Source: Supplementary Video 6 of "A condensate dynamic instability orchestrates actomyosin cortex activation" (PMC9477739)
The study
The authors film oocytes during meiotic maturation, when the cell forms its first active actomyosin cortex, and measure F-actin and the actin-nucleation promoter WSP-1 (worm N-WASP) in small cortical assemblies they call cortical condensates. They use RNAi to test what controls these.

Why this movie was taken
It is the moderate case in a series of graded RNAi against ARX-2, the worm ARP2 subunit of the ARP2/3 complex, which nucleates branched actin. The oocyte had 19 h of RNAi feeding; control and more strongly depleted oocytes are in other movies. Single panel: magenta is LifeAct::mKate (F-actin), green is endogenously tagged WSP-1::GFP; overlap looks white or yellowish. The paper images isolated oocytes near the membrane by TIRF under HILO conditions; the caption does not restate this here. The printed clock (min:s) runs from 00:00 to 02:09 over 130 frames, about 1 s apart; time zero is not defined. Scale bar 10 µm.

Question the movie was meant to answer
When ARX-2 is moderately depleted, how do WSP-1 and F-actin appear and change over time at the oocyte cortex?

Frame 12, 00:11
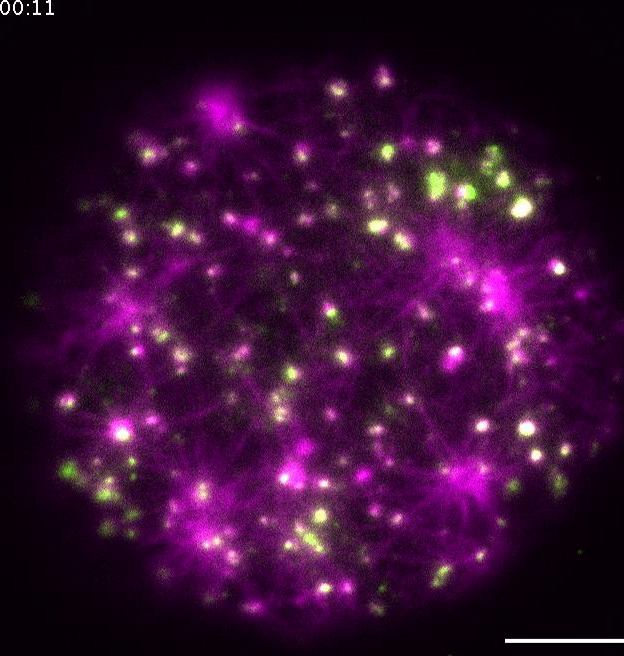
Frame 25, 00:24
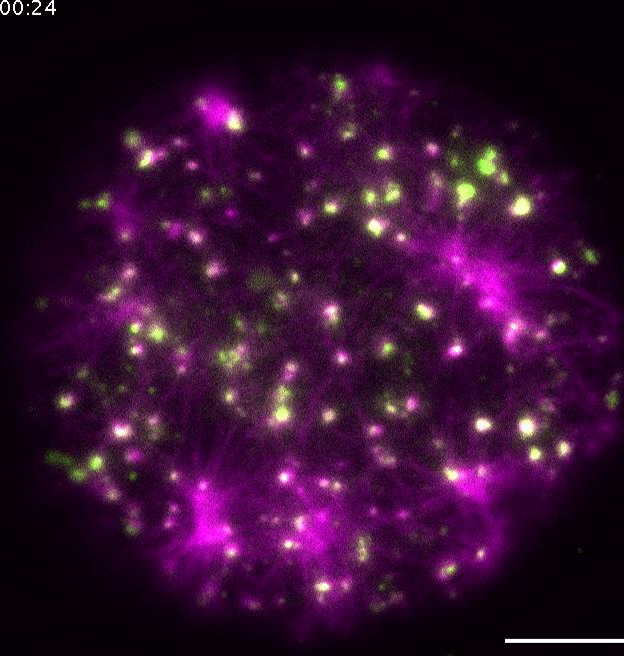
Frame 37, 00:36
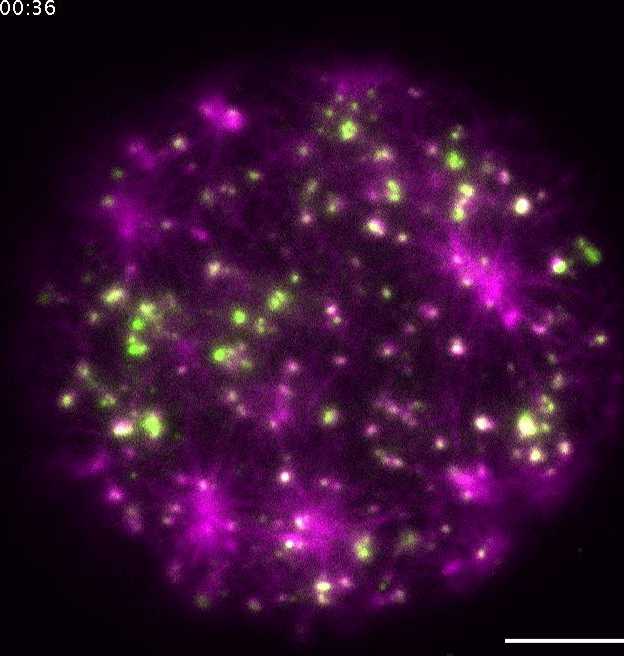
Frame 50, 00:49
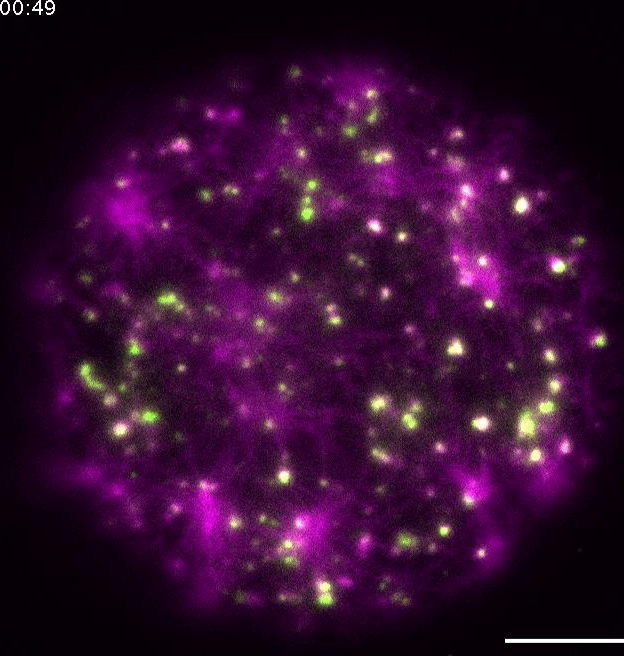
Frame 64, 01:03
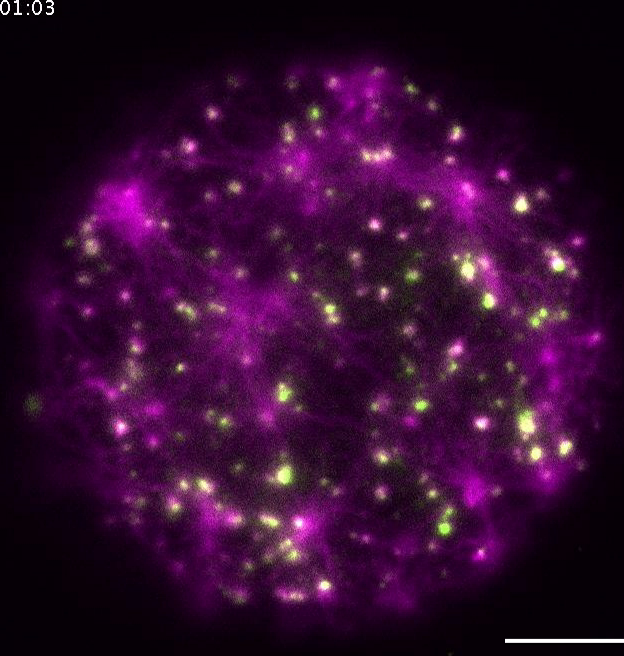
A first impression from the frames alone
Diffuse or radiating F-actin builds up where a WSP-1-rich neighbourhood faded tens of seconds earlier. Seen: the centre-left and left-edge areas become strongly WSP-1-rich at about 00:29-00:47. The centre-left area then carries a diffuse actin mesh at about 00:49-01:19. The left edge gains an actin mass from about 01:13, which becomes one of the largest foci by 01:46-02:09. The upper-right WSP-1 patch (00:11-00:24) is followed by diffuse actin at about 00:47-01:03, and the central WSP-1 cluster (01:32-01:46) by diffuse actin at 02:05. Notes 4, 5 and 9 mention local cases separately, but not as a repeated regional sequence with a delay much longer than the 5-9 s within one condensate. Inference: condensates may seed the later network by releasing branched filaments, so the WSP-1-then-actin order would repeat at a larger scale. Alternatively, independently moving actin foci may simply visit every region.

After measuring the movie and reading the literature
Actin mesh rises half a minute after WSP-1
In one worm egg cell partly depleted of the actin-branching complex, all four surface patches named in advance, and 13 of 18 automatically found ones, gained diffuse actin about 30 seconds or more after filling with the actin-promoting protein WSP-1; the order is seen, but whether the first causes the second was not tested.

Two limits come first. Whether condensates cause the later mesh was not tested and cannot be from a movie; and everything about moderate depletion rests on one oocyte filmed for 130 s. Some figures on this perturbation (Extended Data 5, 7, 8) were not opened.

What is seen: patches of cortex become WSP-1-rich, then carry diffuse actin. At 4 of 4 sites the reader named, WSP-1 reaches 2.3 to 3.7 times the cell mean and diffuse actin peaks later: by 30 s at centre-left, 43 s at upper right and 71 s at the left edge, where it climbs from the time of the WSP-1 peak; at upper centre it is at its highest 27 s later, when the movie ends. Over all windows, actin correlates best with WSP-1 34 s earlier (r about 0.34), above 33 of 33 and 22 of 22 rotated or reflected pairings. Detrending, bleaching correction and masking do not create the lag, and condensate-scale signals give 2-4 s by the same method.

What went against it: 1 of 4 quadrants fails, 5 of 18 events gain no actin, frames 31-130 alone peak at -42 s, and a stricter diffuse measure weakens the correlation to 0.17 at 25 s.

The control oocyte also has a regional relation, in 3 of 3 time thirds and 4 of 4 quadrants, but with another phase: actin is low 30 s before WSP-1 peaks and high 13-25 s after. The stricter measure gives 9 s, so some of this is probably condensate actin. The strongly depleted oocyte is at the edge of chance.

The correlation is highest at zero displacement, and actin gain after removing flow follows WSP-1 by about 10 s here, so wandering foci are not the whole story. But in the control that gain precedes WSP-1, against seeding. Myosin and actin are in phase regionally in Video 2, and the paper finds formin in contractile pulses, not condensates. I favour a regional cycle in which condensate-rich and contractile-actin phases alternate; that is inference.

The source paper, in what I opened, describes WSP-1 before actin only within condensates and calls growth independent of local environment. Mast-cell waves order N-WASP before actin by about 5 s. What is left as new is the regional sequence at about 30 s. More oocytes, with a CYK-1 or Rho reporter beside WSP-1, would decide it.

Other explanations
1. Condensates seed the later mesh with branched filaments (the reader's proposal), about 20%. For: WSP-1 leads locally and flow-removed actin gain follows it by about 10 s in this movie. Against: in the control the flow-removed gain instead leads WSP-1 by 12 s, with no positive-lag peak beyond lag 0; the paper puts formin, not condensates, in contractile pulses. The deciding test, photoactivated actin in condensates, cannot be run on a movie.
2. Independently moving actin foci visit every region, about 10%. For: optical flow explains 34% of 5-s actin change. Against: rotated or reflected fields keep the foci's dynamics but lose the lag (33 of 33; 22 of 22); the peak is at zero displacement. Only partly excluded.
3. Mutual exclusion of actin foci and condensates plus slow fields. It overlaps with the preferred cycle and is not separable from it here. Pure exclusion predicts a symmetric cross-correlation; observed is +0.32 at +30 s and -0.07 at -30 s.
4. Artefact, about 10%. Bleed-through would act at lag 0; the lag survives no normalisation, no detrending and unmasked actin. But the stricter diffuse measure roughly halves it (0.169 at 25 s).

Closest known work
PMC11378572 (opened), nearest of the same kind: mast-cell actin waves in which N-WASP puncta precede Arp3 by 2.78 s and Arp3 precedes LifeAct by 2.32 s, and the Arp2/3 inhibitor CK-666 lengthens the period. Differs: cell type, about 5 s against about 30 s, and no separate diffuse mesh measured. PMC9477739 (source, opened): same cell and labels, WSP-1 then F-actin, but within single condensates over seconds. PMC9206115 (search abstract only): complementary waves of F-actin and Rho regulators in frog and starfish. PMC11648614 (abstract only): N-WASP surface condensation in vitro. PMC10569601 (abstract only): actomyosin in C. elegans meiosis. Left as new: a regional WSP-1-then-diffuse-actin sequence, several micrometres wide and about 30 s apart, in one arx-2 RNAi C. elegans oocyte.

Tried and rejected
Bleed-through into the LifeAct plane; chance pairing of slow fields; normalisation and detrending artefacts; pure transport of foci, only partly excluded. A large robustness run returned nothing and was redone in pieces. Video 4: WSP-1 and ARX-2 are co-regional (0.64 at lag 0, maximum 0.74 at +10 s) but there is no actin label. The pixel size rests on a scale bar touching the frame edge, possibly clipped; time lags are unaffected.

